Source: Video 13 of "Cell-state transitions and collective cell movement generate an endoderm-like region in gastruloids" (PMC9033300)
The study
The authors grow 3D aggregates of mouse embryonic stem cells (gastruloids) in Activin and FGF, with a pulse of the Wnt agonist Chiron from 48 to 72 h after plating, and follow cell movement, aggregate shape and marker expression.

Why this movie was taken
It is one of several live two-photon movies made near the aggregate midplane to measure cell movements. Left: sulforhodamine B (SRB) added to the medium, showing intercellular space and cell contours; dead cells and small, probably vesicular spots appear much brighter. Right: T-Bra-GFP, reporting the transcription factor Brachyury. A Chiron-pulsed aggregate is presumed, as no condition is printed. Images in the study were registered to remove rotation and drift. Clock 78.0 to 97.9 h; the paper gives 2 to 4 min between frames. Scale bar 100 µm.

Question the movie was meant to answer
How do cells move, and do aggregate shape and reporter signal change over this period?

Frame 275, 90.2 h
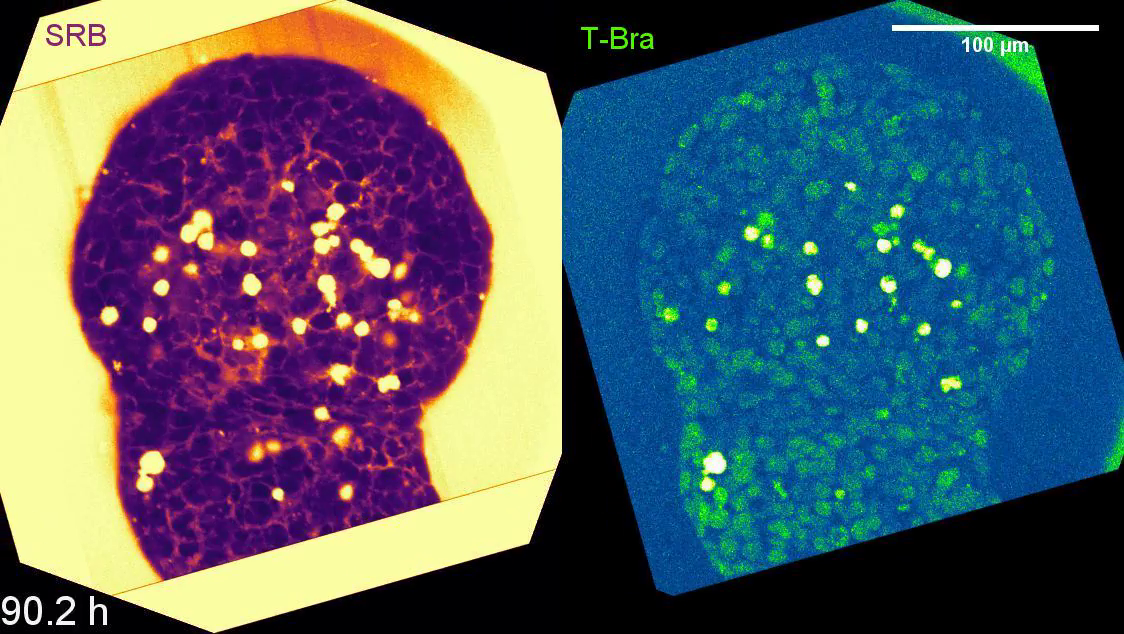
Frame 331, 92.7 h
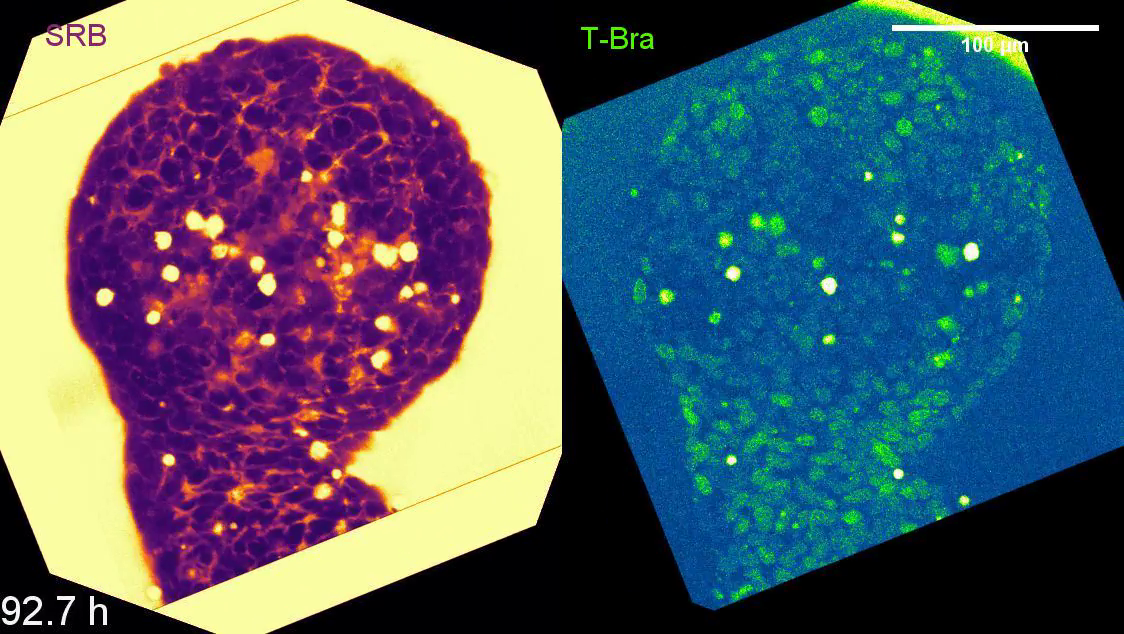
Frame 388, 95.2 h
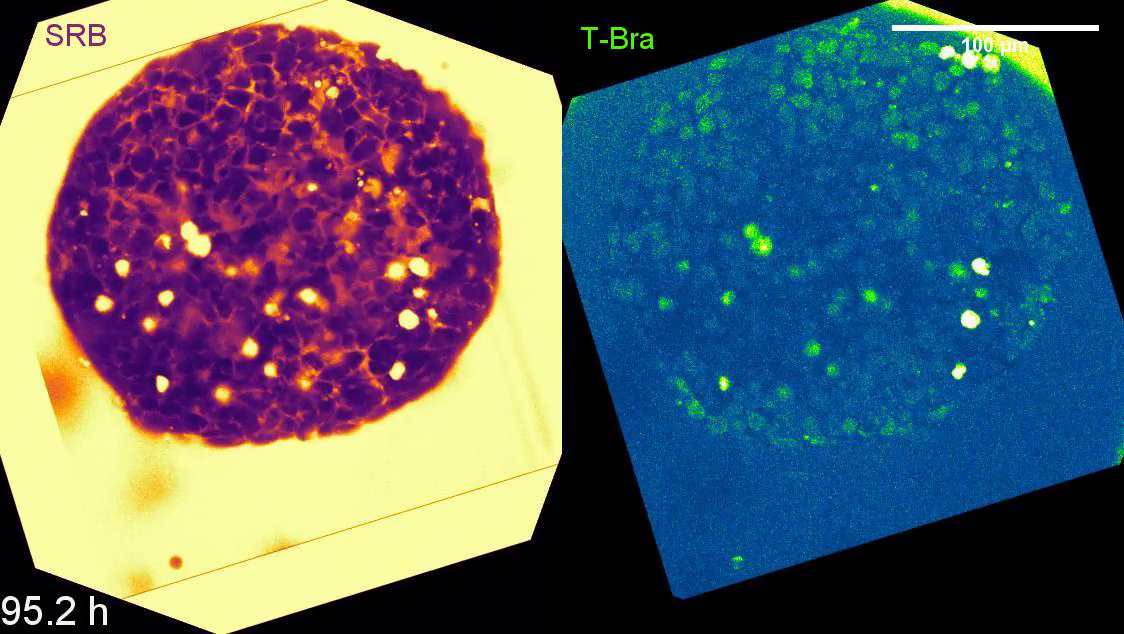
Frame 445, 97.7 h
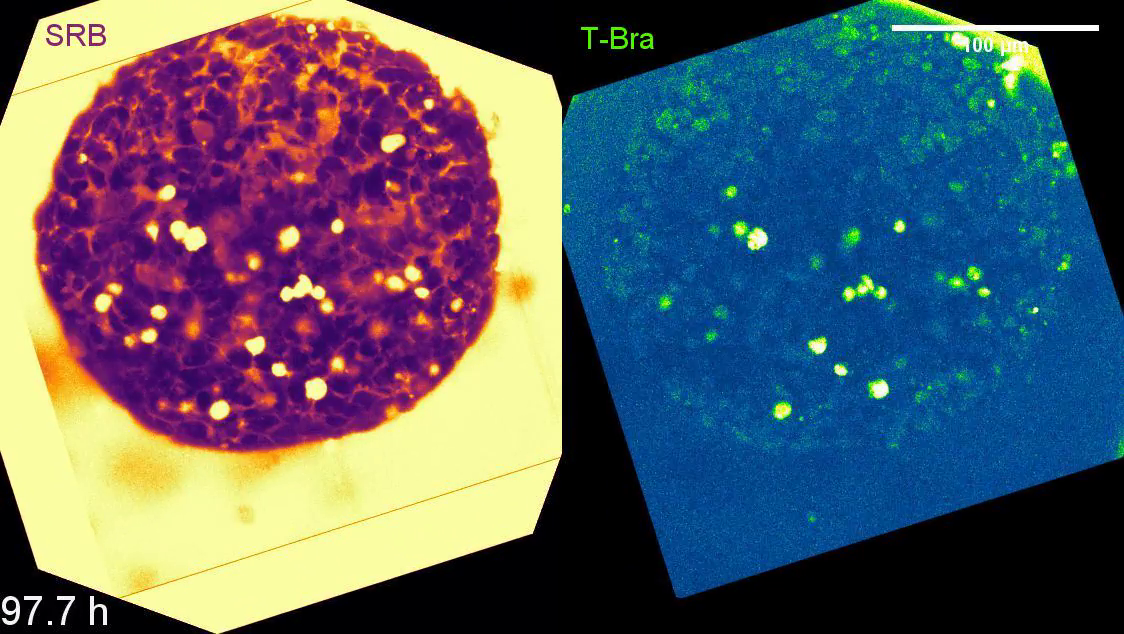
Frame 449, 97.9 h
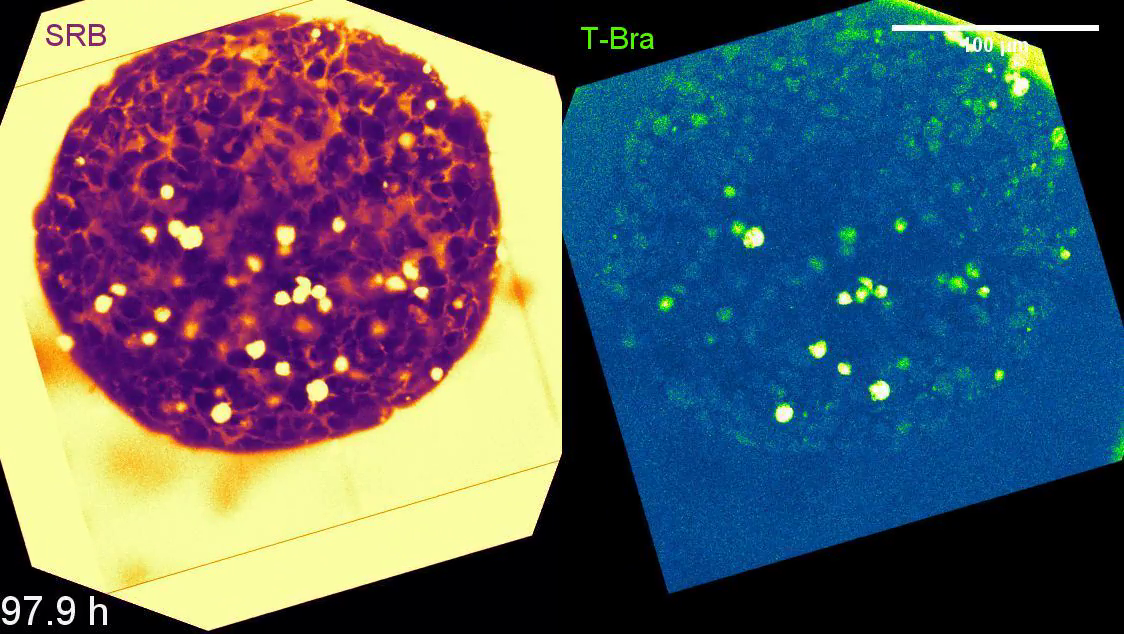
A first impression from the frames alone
Neck narrowing accelerates to an apparent pinch-off of the T-Bra-high trunk. Seen: the waist narrows slowly for hours (about 155 µm at 88.0 h, 147 at 90.2 h). It then collapses (about 105 µm at 92.7 h, 60 at 93.5 h, 40 at 93.9 h) and is gone at 94.0 h. Late neck cells are loose, with dye-filled holes between them, and the final gap opens on the flank that had stayed smooth. Inference: accelerating collapse suggests a mechanical instability, such as tension-driven pinching followed by tearing, rather than steady contraction. If real, the gastruloid splits along its own fate boundary. Tilt or a focus shift is a serious alternative, because corpses change plane between 92 and 94 h.

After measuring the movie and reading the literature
Gastruloid trunk drops out of view, cause open
In one optical slice of one mouse stem-cell aggregate, the link between round head and outgrowing trunk narrows faster and faster, then the whole visible trunk leaves the slice within about four minutes while the head stays still; one slice cannot show whether the trunk tore off or folded out of the plane.

What would decide this finding, a z-stack or wide field after 94 h and a measurement of tension, does not exist in the movie. The claim rests on one event in one aggregate; none of five other opened movies loses its trunk, though only three run long enough to show it.

A gastruloid grown with Activin and FGF forms a round head and pushes out a Brachyury-reporter-high trunk. In section, the link between them narrows with acceleration: 148 µm at 88.0 h, 143 at 90.2, 106 at 92.7, 69 at 93.5, 31 at 93.9, then zero. The first reader's observation is confirmed.

The last step is not a neck thinning to a thread. At frame 359 the trunk at the field edge is still about 65 µm wide; one imaging interval later only a cell, debris and a ragged stump remain. The trunk at the field edge had shrunk from 125 µm over the same two hours. A trunk cut but lying in the plane should show its far end, so it has left the plane, cut or not.

A focus jump does not explain it. Head texture between successive images correlates at 0.92 across the loss, against 0.90 to 0.92 in neighbouring pairs. The same test on video 14, where the whole aggregate rolls, drops from 0.92-0.97 to 0.64-0.68, so it can see such a jump. The trunk moved while the head stayed still.

Folding and tearing remain about even. Folding is supported by attached one-sided bends in videos 10 and 14, by fixed aggregates with deep notches that are still joined, and by soft shadows that linger near the head. Tearing is supported by shed bodies, the ragged stump, and a head that does not turn when the trunk goes. I give attached folding 48% and severing 45%.

The stronger claims are weak or untested. Acceleration does not prove a mechanical instability, because a cylinder sliding out of a plane would also lose width ever faster. The loss is not exactly on the fate boundary: reporter signal rises near y 380-410, the break is near y 470-490, and a T-Bra-high rim stays on the head. Wall compression is possible, but contact is not seen.

The source paper does not describe the event in the text and figures opened. The nearest other paper reports snowman-shaped gastruloids under ROCK inhibition and simulated tissues that occasionally split. What is left as new is one possible live separation, to be checked in the original 10-slice stacks.

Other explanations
1. Completely severed trunk, about 45% (evidence above). Within it, tension-driven pinching at the fate boundary, about 10%: for, accelerating narrowing and snowman shape; against, asymmetric gap, the trunk shrinking too, break inside the T-Bra-high tissue, 0 of 5 repeats; tension untested.
2. Focus shift, rigid tilt, splice or registration error alone, about 7%. For: single plane in a registered movie; video 14 has a real roll. Against: head correlation unchanged at the loss, with a working positive control. A slow tilt over hours is less well excluded; rows y 80-160 sit at 0.5-0.7 per 16 min throughout 92-97 h.
3. Compression between well walls, a possible cause of either folding or tearing. Head-to-wall gap falls from about 21-23 µm (90.7-92.6 h) to 16-17 µm (93.9 h), with no jump at the loss. Contact is not seen, part of the corner is hidden by the display, and the far wall is out of field. Untested.
4. Photodamage or dye toxicity loosening the neck: untested.

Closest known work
PMC9033300 (source, opened): same aggregates with a tip, and fixed examples with one-sided notches; neck collapse or loss of the trunk not described in the parts read.
PMC10866519 (nearest other paper; opened at search terms only): ROCK-inhibited gastruloids fail to elongate but cell types still separate into snowman shapes, likened there to this endoderm protocol; simulated tissues occasionally split into disconnected parts at the largest pulling forces. Same: snowman shape and the idea of splitting. Left as new: a possible live separation without inhibitor, one unverified event.
PMC13752376 (opened at search terms): 'neck' of cell streams; no separation in the returned passages.
PMC5702072 (abstract only): T/Bra polarization and elongation.

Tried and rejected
Splice: only regular every-third duplicates; the large whole-panel change at frame 361 (9.5, median 6.2) fits the lost trunk. Focus jump at the loss: rejected by the head test with positive control. A second version of the 16-min test, on differently scaled images and wider rows, gives lower head values (median 0.72-0.76) than a check, but again no dip across the loss. First wall-gap measure was contaminated by the scale bar, redone; values after about 95 h are unusable because bright debris enters the mask. Circle fit of the well failed (radii 5-108 µm), so well size is unmeasured. Head area was spoiled at 88-90 h by a shadow. Trunk correlation is noisy even before the event: the lowest row is already 0.31 at 91.8 h and was 0.22 at 89.3 h, and only 1-5 patches remain per row. GFP is read from a colour map, ordinal only.

